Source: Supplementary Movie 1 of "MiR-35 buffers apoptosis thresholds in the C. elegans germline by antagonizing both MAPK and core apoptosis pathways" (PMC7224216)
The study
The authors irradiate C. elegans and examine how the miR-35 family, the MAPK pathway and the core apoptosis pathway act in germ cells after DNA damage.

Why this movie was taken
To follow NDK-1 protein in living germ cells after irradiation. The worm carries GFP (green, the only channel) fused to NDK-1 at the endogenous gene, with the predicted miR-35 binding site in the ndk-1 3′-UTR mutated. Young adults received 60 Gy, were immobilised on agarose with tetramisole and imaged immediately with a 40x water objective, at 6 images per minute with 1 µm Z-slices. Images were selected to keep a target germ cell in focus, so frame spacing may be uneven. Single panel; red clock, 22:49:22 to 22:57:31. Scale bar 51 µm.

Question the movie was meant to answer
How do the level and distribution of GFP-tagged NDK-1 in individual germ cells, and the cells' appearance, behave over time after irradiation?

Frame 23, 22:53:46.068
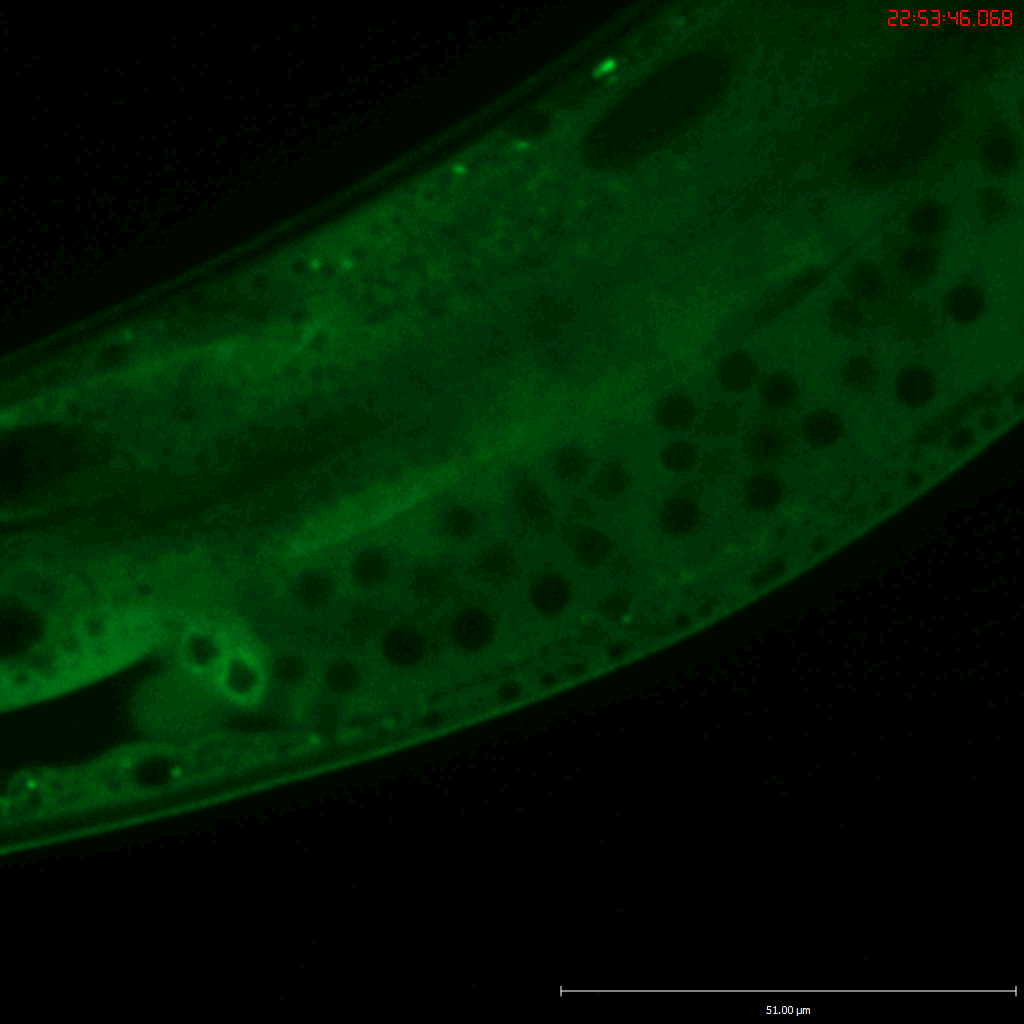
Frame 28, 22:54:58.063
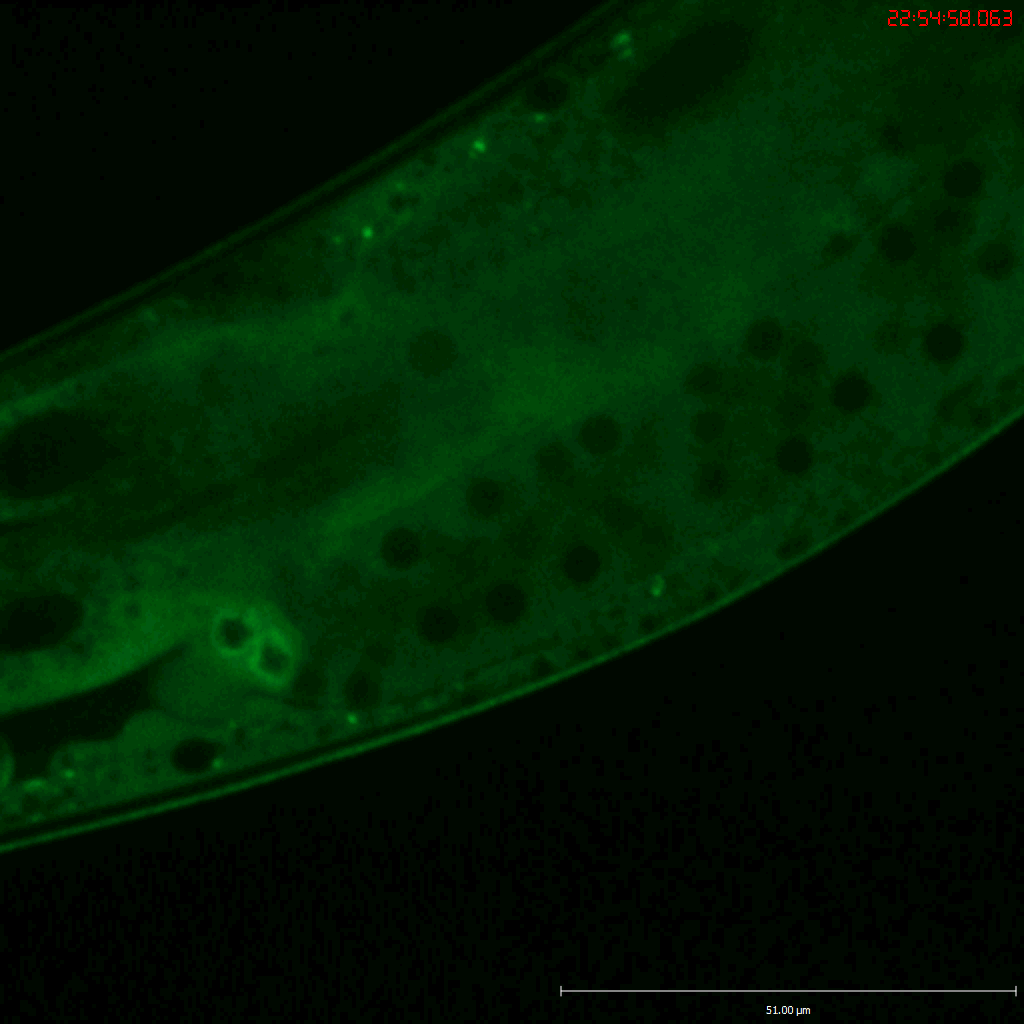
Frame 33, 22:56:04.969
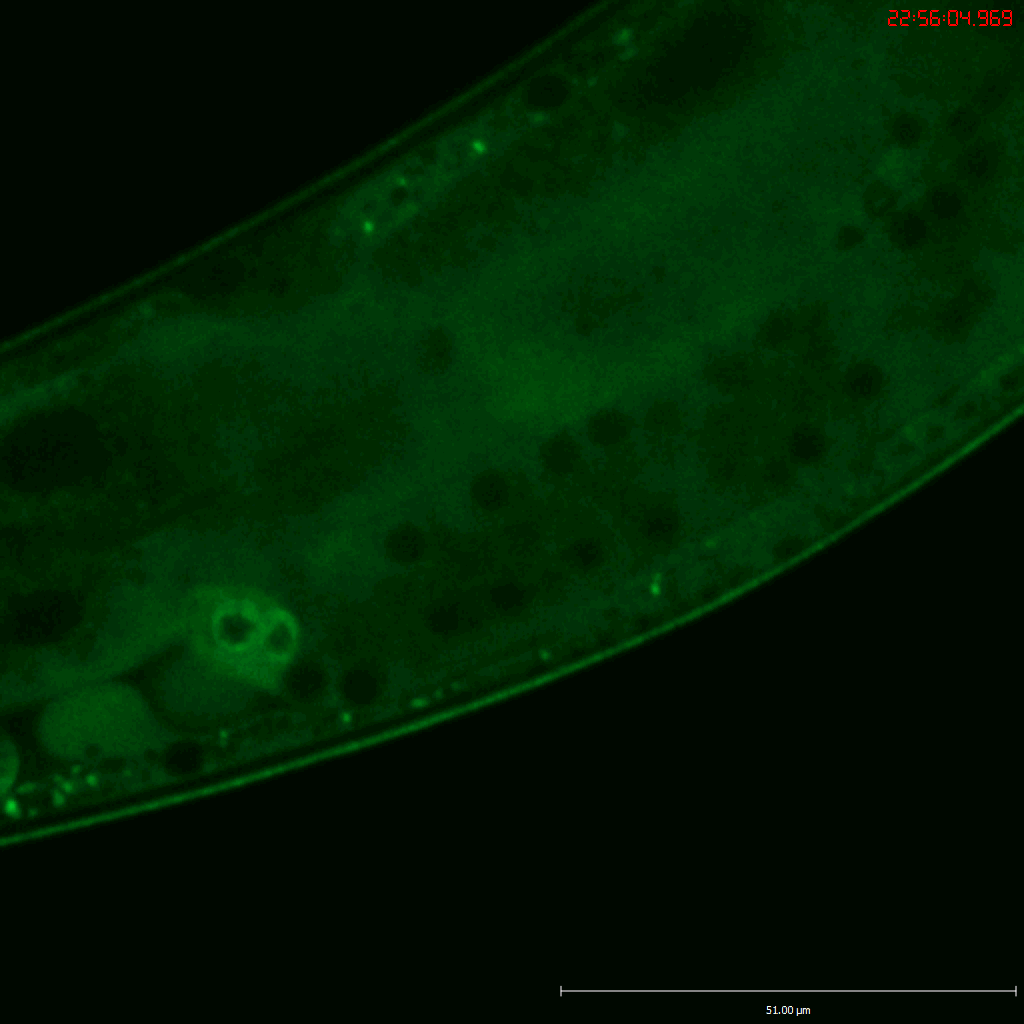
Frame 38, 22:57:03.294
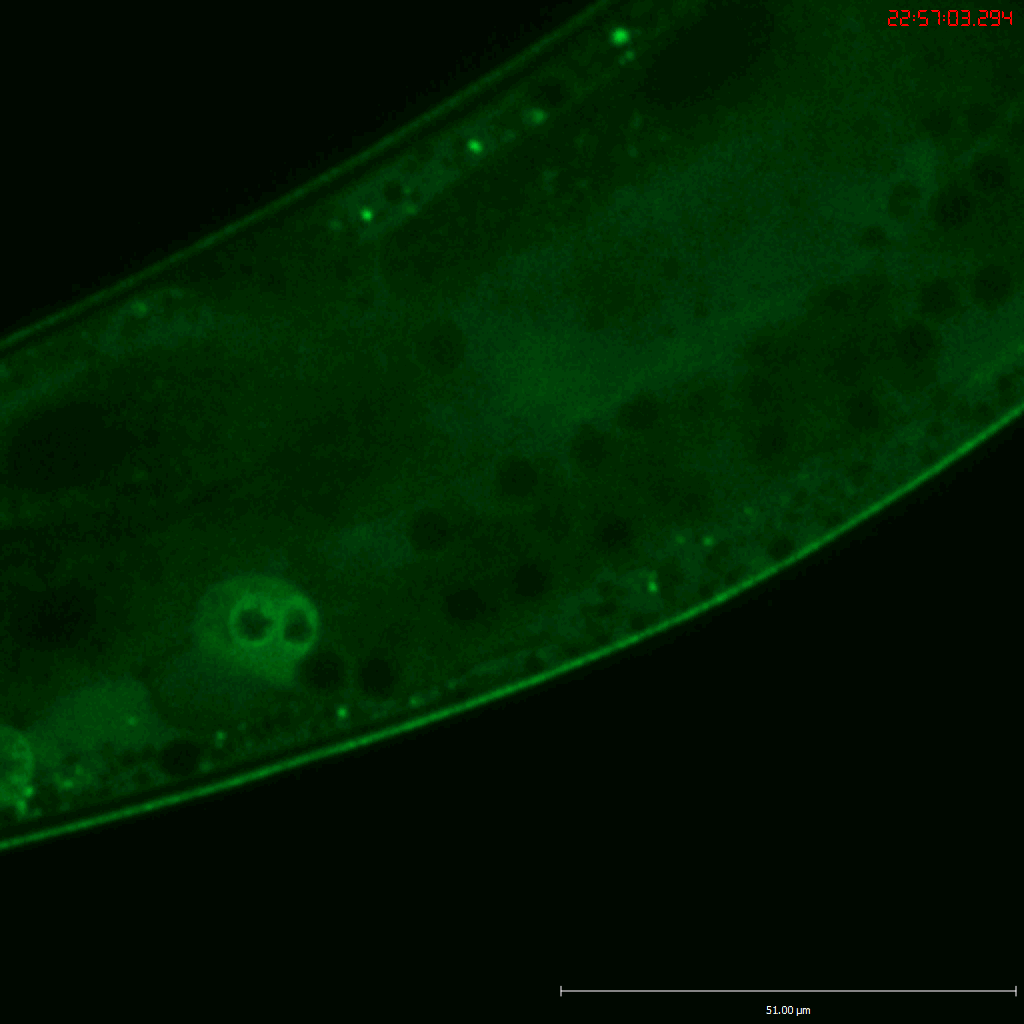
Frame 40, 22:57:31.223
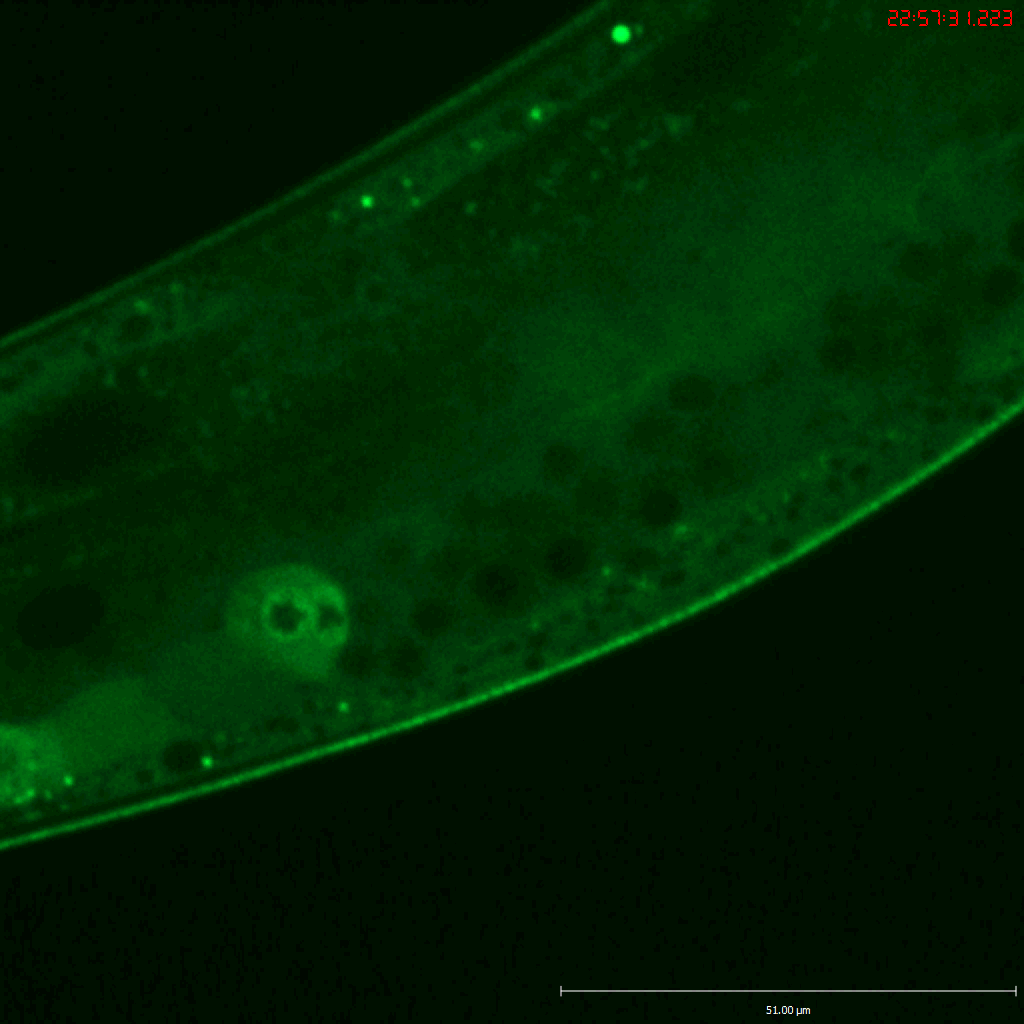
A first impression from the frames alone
Both ringed cells end up inside one rounded NDK-1-rich body, like two objects in a single host cell. Seen: a broader NDK-1-rich patch surrounds both rings by frame 33, gains a convex outline by frame 38 and moves with them as a unit in frame 40. Known: a sheath cell can engulf dying germ cells, and sheath around corpses is reported to express NDK-1. Inference: this could be one sheath cell holding two corpses, two germ cells sharing a compartment that detach together, or a vacuolated somatic cell that came into section. Two neighbours in one envelope would be an informative arrangement.

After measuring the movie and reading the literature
Two dying germ cells share one bright envelope
In one irradiated worm, one pair of neighbouring germ cells with bright NDK-1 rings ends up inside a single rounded NDK-1-rich body; it may be a gonad support cell holding two dying cells, but nothing in the movie identifies the host, and focus drift and fading of the surrounding gonad make part of the apparent change.

First, what could not be tested: no membrane, sheath or nuclear marker, and no full stack, exists for this body, so its host is inferred. All claims concern one pair of cells in one worm.

When C. elegans germ cells die near the bend of the gonad, the thin sheath cells wrapping the gonad eat them. The first reader noticed two bright-ringed cells finishing inside one rounded, NDK-1-rich body. That is seen. The body is closed in 8 of 8 frames 33-40 and convex in 7, about 12-13 um across, with both rings inside. An upward line profile shows a ring, a dimmer plateau and an edge; the downward profile lacks a sharp edge. Both rings and the outline shift together in frame 40.

The story of how it arises needs correcting. A merged halo is already visible by about frames 14-25. The body does not brighten: the gonad loses about 70% of its signal while the halo loses about a quarter to a third. The focal plane drifts, replacing neighbouring nuclei at frames 26-27. 'Ends up inside' is therefore partly a change of section, and the turning of the pair may be rotation or a tilted cut.

The printed clock is suspect. Fig 3d appears by eye to show the same images with 10 s-grid stamps covering about 31 min; the movie's stamps are irregular, while Movie 2's keep a grid apart from one offset change. I infer that the movie clock is not acquisition time.

What is the body? A sheath cell holding two corpses is the leading reading, at roughly even odds. An earlier NDK-1 reporter labels sheath around dying germ cells, and electron microscopy has shown three corpses in one sheath cell. Against it, this paper's endogenous tag was reported as restricted to germ-cell cytoplasm, no host nucleus is visible, and a single ringed cell in Movie 2 has a halo reaching almost as far (about 6 um radius). So two merged germ-cell halos, or a shared germline compartment, remain live. Published binucleate apoptotic cells are small with little cytoplasm, which counts against the latter.

In Movie 2 about three ringed cells were seen and none shares an envelope, so the arrangement is 0 of 1 elsewhere. The source paper prints the body in the last panels of Fig 3d, and the passages read do not comment on it.

Verdict: a true, already printed but undescribed arrangement, probably of a known kind. Its use is cautionary: some NDK-1 signal around these two cells may belong to a surrounding cell. Germline membrane and sheath markers in full stacks would decide.

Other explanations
1. Two germ cells sharing one germline compartment, or simply two NDK-1-rich dying cells whose cytoplasm halos merge: about 28%. For: syncytial cytoplasm, tag reported as germline cytoplasmic, a single ringed cell in Movie 2 has its own broad halo, binucleate apoptotic cells exist. Against: published binucleate apoptotic cells are relatively small with little cytoplasm, the two rings start as separate neighbours 5.6 um apart and the left rings later, and dying cells shrink.
2. Sectioning effect: two corpses over, under or beside a bright lobe of other tissue: about 19%. For: plane drift, replaced neighbours, changed offset, continuity with bright tissue on the left, no sharp lower edge. Against: closed edge in 8 of 8 late frames while it moves with both rings; whole-worm motion weakens this.
3. Coelomocyte or vacuolated somatic cell: about 5%. For: grey ovoids lie beside it in the cavity. Against: the left ring is followed frame by frame to a normal-looking germ nucleus, though with plane drift.

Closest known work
Nearest: PMC6053125 (opened): TEM of three apoptotic germ cells in one phagolysosome of one wild-type sheath cell; also binucleate apoptotic cells. Same: several dying germ cells in one somatic host. Differs: fixed EM, no irradiation, no NDK-1, no live sequence.
PMC3962447 (opened): transgenic NDK-1::GFP strong in sheath cells around dying germ cells at the loop. Differs: other reporter, static, no two-in-one arrangement in the passages read.
PMC6819981 (opened): NDK-1 with DYN-1 in engulfment; restates sheath expression.
PMC11376560 (opened): live tracking of germ cells that shrink, cellularise and are engulfed; no NDK-1.
PMC8548275 (found in search 25, not opened): shrinking germ cells are extruded and die.
Left as new: only a live example of one pair, with NDK-1::GFP around it, if it is that arrangement.

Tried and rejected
Display rescaling as sole cause: rejected, since halo/gonad rises with background subtracted, though the offset does change. Duplicate or frozen frames: none (all consecutive differences above zero). Saturation near the body: none; no pixel reaches 250 in rows 100-899 in any frame, the 255 maxima in frames 37, 39 and 40 lie in the top rows. Halo relative to tissue above: gives no onset. Movement relative to right-hand nuclei: unusable, they change identity at frames 26-27. NDK-1 accumulating in the envelope: rejected, raw signal does not rise. Movie 2 as proof that single ringed cells lack a plateau (my first version): withdrawn, because the profiles were measured differently and only one cell was measured. The gonad reference is a fixed pixel window that nuclei drift through, so ratios are approximate.

